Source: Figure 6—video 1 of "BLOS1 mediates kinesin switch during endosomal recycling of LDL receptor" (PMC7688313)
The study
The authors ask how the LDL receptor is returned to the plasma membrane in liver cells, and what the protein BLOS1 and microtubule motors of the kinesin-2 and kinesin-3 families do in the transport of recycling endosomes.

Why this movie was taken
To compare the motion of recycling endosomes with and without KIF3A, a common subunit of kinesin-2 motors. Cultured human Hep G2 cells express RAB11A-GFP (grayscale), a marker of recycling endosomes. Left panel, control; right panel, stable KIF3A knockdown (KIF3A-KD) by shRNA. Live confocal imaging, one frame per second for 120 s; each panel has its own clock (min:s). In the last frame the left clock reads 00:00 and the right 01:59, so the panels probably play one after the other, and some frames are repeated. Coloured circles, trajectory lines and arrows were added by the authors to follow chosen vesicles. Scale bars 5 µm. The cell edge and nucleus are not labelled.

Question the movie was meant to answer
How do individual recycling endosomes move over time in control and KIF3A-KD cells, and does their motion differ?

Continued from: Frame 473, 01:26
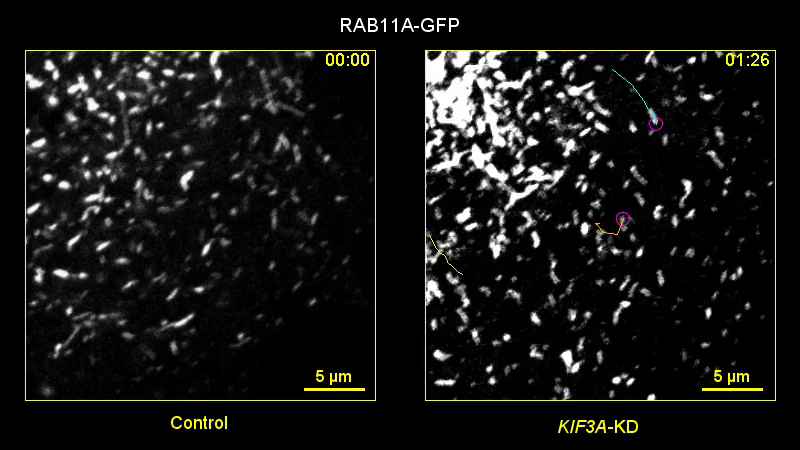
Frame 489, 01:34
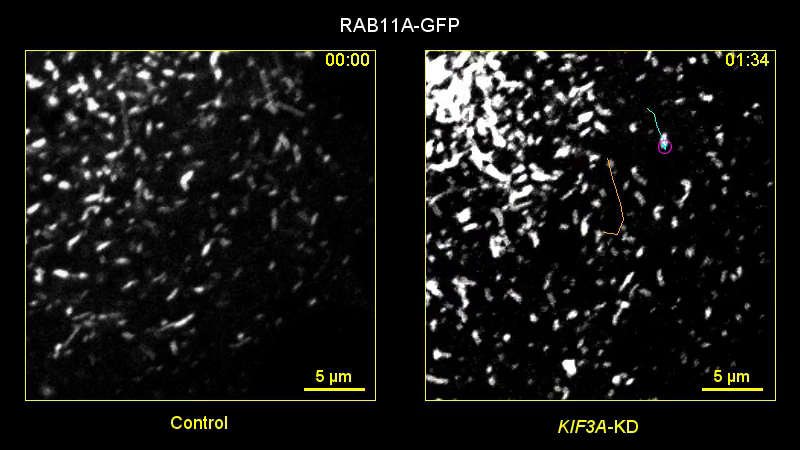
Two KIF3A-KD recycling endosomes heading different ways now run and then stop within about a second of each other, so movement still comes in bursts. The carrier that had hooked round after its long pause accelerates to roughly 1.5–2 µm/s and covers about 5 µm along a nearly straight line by 01:29. It stalls at 01:30, where its tracking ends. This run brings it some 3 µm nearer the dense mass and leaves it less than 3 µm from where it was first tracked, so most of its earlier straight run is undone. If the mass is perinuclear, dynein is the likely motor.

The rod on the smooth arc adds about 2 µm away from the mass, with a kink, then stays put from about 01:30 to 01:34, at the spot where earlier carriers on this route stalled. It may have lost its motors or reached a tether or crossing; without a marked membrane, docking cannot be claimed.

Under the mass, the branched process separates into shorter rods, consistent with tubule fission, although overlapping carriers drifting apart would look similar.

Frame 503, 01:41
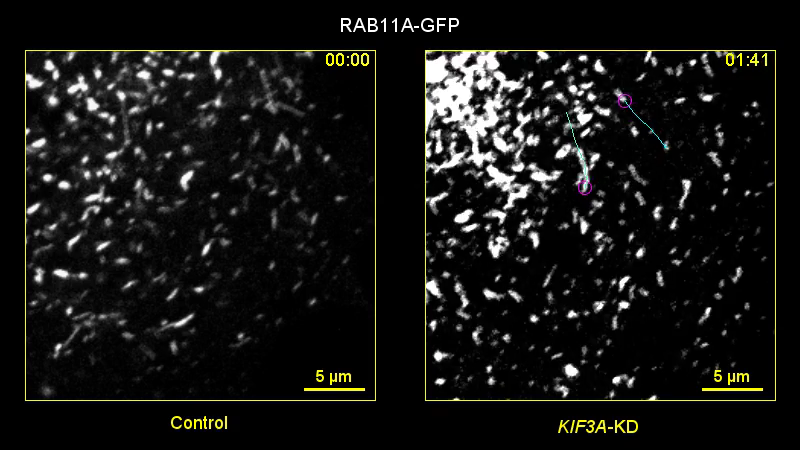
A KIF3A-KD recycling endosome that had parked after its outward run now leaves the spot and heads back, so that stop was not permanent docking either. The rod stays put until 01:35, then covers about 5 µm by 01:41 in uneven steps of roughly 0.5–1.2 µm/s. It follows a new, nearly straight line rather than its outbound path and ends about 4 µm nearer the dense mass. That fits transfer to another microtubule, with dynein the likely motor if the mass is perinuclear.

A second carrier moves the opposite way, from among the crowded carriers toward the lower margin. It covers about 6 µm in 6 s at roughly 1–1.3 µm/s, slowing to 0.7 µm/s by 01:41. It looks elongated along its track, with the tracked point at the leading end, as if motors draw out a tubule from the front, although neighbours aligned on the same microtubule could look similar. Kinesin-3 or residual kinesin-2 could drive it, so two-way traffic persists after knockdown.

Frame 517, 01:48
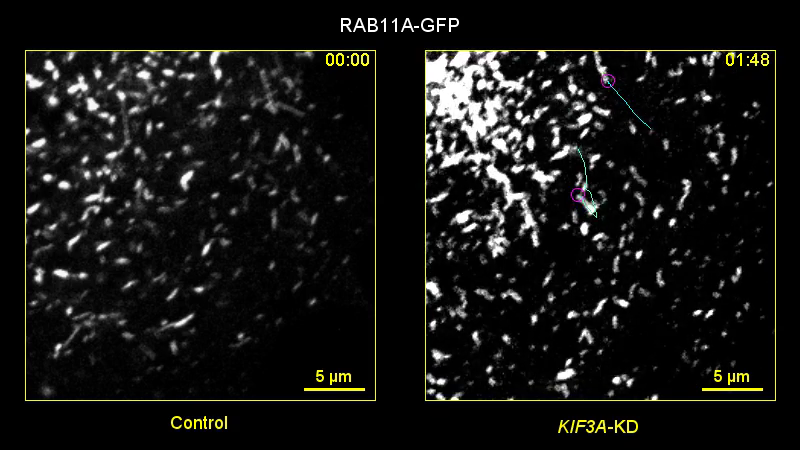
KIF3A-KD recycling endosomes keep moving in bursts, and the outbound carrier now turns back. After a pause of about a second, it advances at roughly 1.2 µm/s to 01:44. It barely moves in the next second, then reverses by about 1.4 µm in one second and slows, ending some 2.4 µm back toward the dense mass by 01:48. Its return starts on a different line, but a bright elongated body stays near the turning point while the tracked end extends from its opposite side. Opposing motors may therefore be pulling on different ends of one tubule, though two overlapping carriers could look alike.

The returning rod hardly moves from 01:41 to 01:43, then advances about 1.8 µm in a single second and stops against a process that reaches in from beyond the imaged field. It stays there to 01:48, held by contact, crowding or a tether.

Under the mass, separate rods become a continuous branched process about 7 µm long by 01:48. This may be tubule growth or joining, but the saturated display could merge neighbours. Reversal after outward-looking runs recurs here, whereas the control reversals were short shuttles.

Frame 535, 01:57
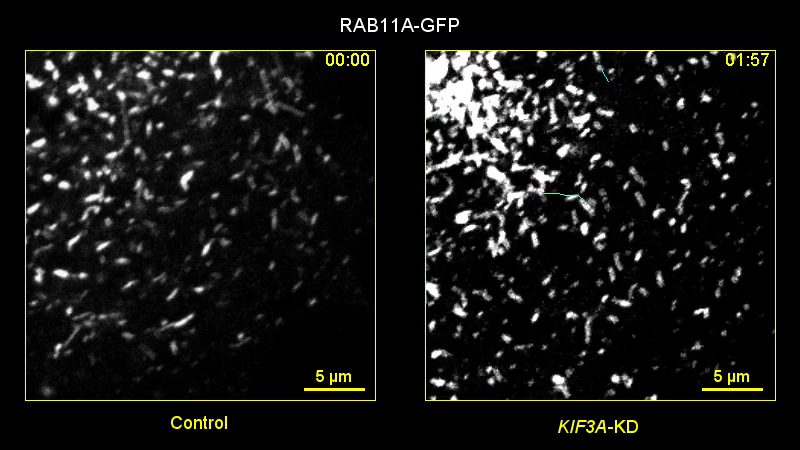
The outbound KIF3A-KD recycling endosome completes its turnaround as a sustained but slow return. Its tracked end covers about 3 µm from 01:48 to 01:54, mostly at 0.5–0.7 µm/s, nearly straight toward the crowded carriers, then slows and its tracking ends beside the branched process. If the mass is perinuclear, dynein is the likely motor, with crowding perhaps slowing its arrival. A continuous strand links the tracked end to the bright body until about 01:50, then a gap opens while the body stays near the turning point. This favours a piece breaking off a tubule, or two carriers that had overlapped.

The other rod steps about a micrometre along the process at 01:49 and is last followed almost exactly where it was picked up at 01:19. Thirty seconds and nearly 20 µm of travel have brought it no net progress, so fast movement without KIF3A need not mean delivery.

Under the mass, the continuous process has separated by 01:50, and one branch later appears to meet the arriving carrier; contact and fusion look alike here. The mass persists after nearly two minutes of two-way traffic, so its upkeep does not require carriers to stop moving.

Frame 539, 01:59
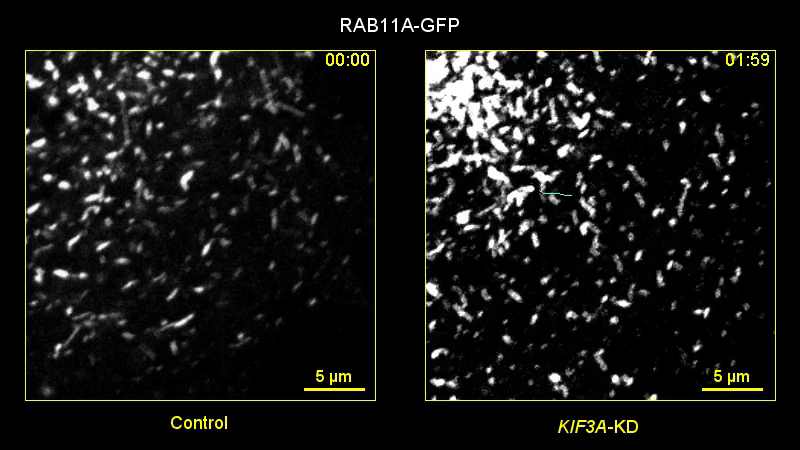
KIF3A-KD recycling endosomes are still active in the last two seconds. The returning carrier, no longer tracked, cannot be told from its crowded neighbours. Nearer the lower margin, a thin rod no one was tracking shifts about 3 µm farther from the dense mass by 01:59, some 1.5 µm/s if it is the same carrier, and looks shorter. Kinesin-3 or residual kinesin-2 could drive it if this is outward. Below the crowd, a bright rod and a neighbouring hook form one curved process, either a joining tubule or overlap.

Across the movie, both cells show fast runs and reversible pauses, so knockdown does not abolish motility. The contrast lies in persistence: seven followed control carriers end about 7–23 µm from their starts, while ten followed KIF3A-KD carriers move at similar speeds yet end only 0.1–8 µm away, because nearly all turn back. That fits kinesin-2 keeping carriers on course, so that without it opposing motors win more often after a stop. The dense mass would fit weaker net outward transport, but proof needs unselected tracks, more cells and a known microtubule polarity.

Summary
Hep G2 cells return internalised receptors to the surface partly through RAB11A-positive recycling endosomes, which from other work are moved along microtubules by kinesins and dynein. In the control, dispersed carriers alternate pauses with smooth runs averaging about 1 µm/s, with bursts near 2 µm/s. One covers nearly 20 µm from 00:08 to 00:23. Most resume their heading after pausing (00:34–00:37, 01:14–01:17), and one parked for 30 s runs again at 01:27. Several reach the sparse, possibly peripheral, margin, though one run goes inward.

In the KIF3A-KD cell, carriers crowd into a dense, possibly perinuclear mass from 00:00 to 01:59, with many others beyond it. Tracked carriers still run at about 1–2 µm/s and can travel 13 µm (00:24–00:33). Nearly all then turn back (00:10–00:16, 00:34–00:40, 00:50–01:00, 01:26–01:29, 01:35–01:49, 01:45–01:54); one travels nearly 20 µm and ends where it began (01:19–01:49). Thin processes lengthen, branch and separate in both cells, probably as remodelling tubules. Neither population visibly redistributes over two minutes.

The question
The movie answers in part. Individual carriers move in bursts in both cells. Speed does not visibly differ: run speeds overlap, and the two whole-field patterns change at about the same rate. Persistence does differ among the followed carriers. Seven control carriers end 7–23 µm from their starts, keeping more than half of their path as net displacement; ten KIF3A-KD carriers end 0.1–8 µm away, keeping less than half. Control reversals are short shuttles (01:17–01:34), whereas KIF3A-KD reversals undo whole runs. In other work, kinesin-2 depletion likewise left early-endosome velocity unchanged but reduced how far they travelled (PMC6163544).

The crowding fits weaker net outward transport, but the control is also denser on one side, and the knockdown display is saturated. With one cell each, author-selected tracks, possibly different regions and unmarked microtubule polarity, the movie cannot prove that knockdown causes the reversals or say which direction is lost.

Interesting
1. KIF3A-KD carriers reuse an arc beside the dense mass (00:00–00:16, 00:34–00:53, 01:19–01:30). All four followed along it stall or turn within about a micrometre of the same spot, then go back. This suggests a lasting microtubule bundle meeting a crossing or end. The shared route and turning point are fairly certain, the cause moderately so. In companion movies with labelled microtubules, carriers pause at marked intersections. Imaging microtubules, RAB11A and an end marker in KIF3A-KD cells would test it.

2. Branched processes below the mass form and separate (01:18–01:34, 01:48–01:50), and one persists for 8 s. Recycling endosomes may exchange membrane through tubule fission and fusion. Confidence is moderate to low because neighbours can overlap. Super-resolution imaging and photoactivated RAB11A or cargo would show continuity.

3. After pauses of at least 3 s, followed control carriers kept within about 40° of their heading in nine of ten cases, KIF3A-KD carriers in three of seven. Kinesin-2 may help the same motor win again after a stop; reconstituted vesicles show opposing motors competing during pauses, with reversals following (PMC10662051). Confidence is moderate to low because tracks were few and selected. Unbiased tracking, KIF3A rescue and dynein inhibition would test it.

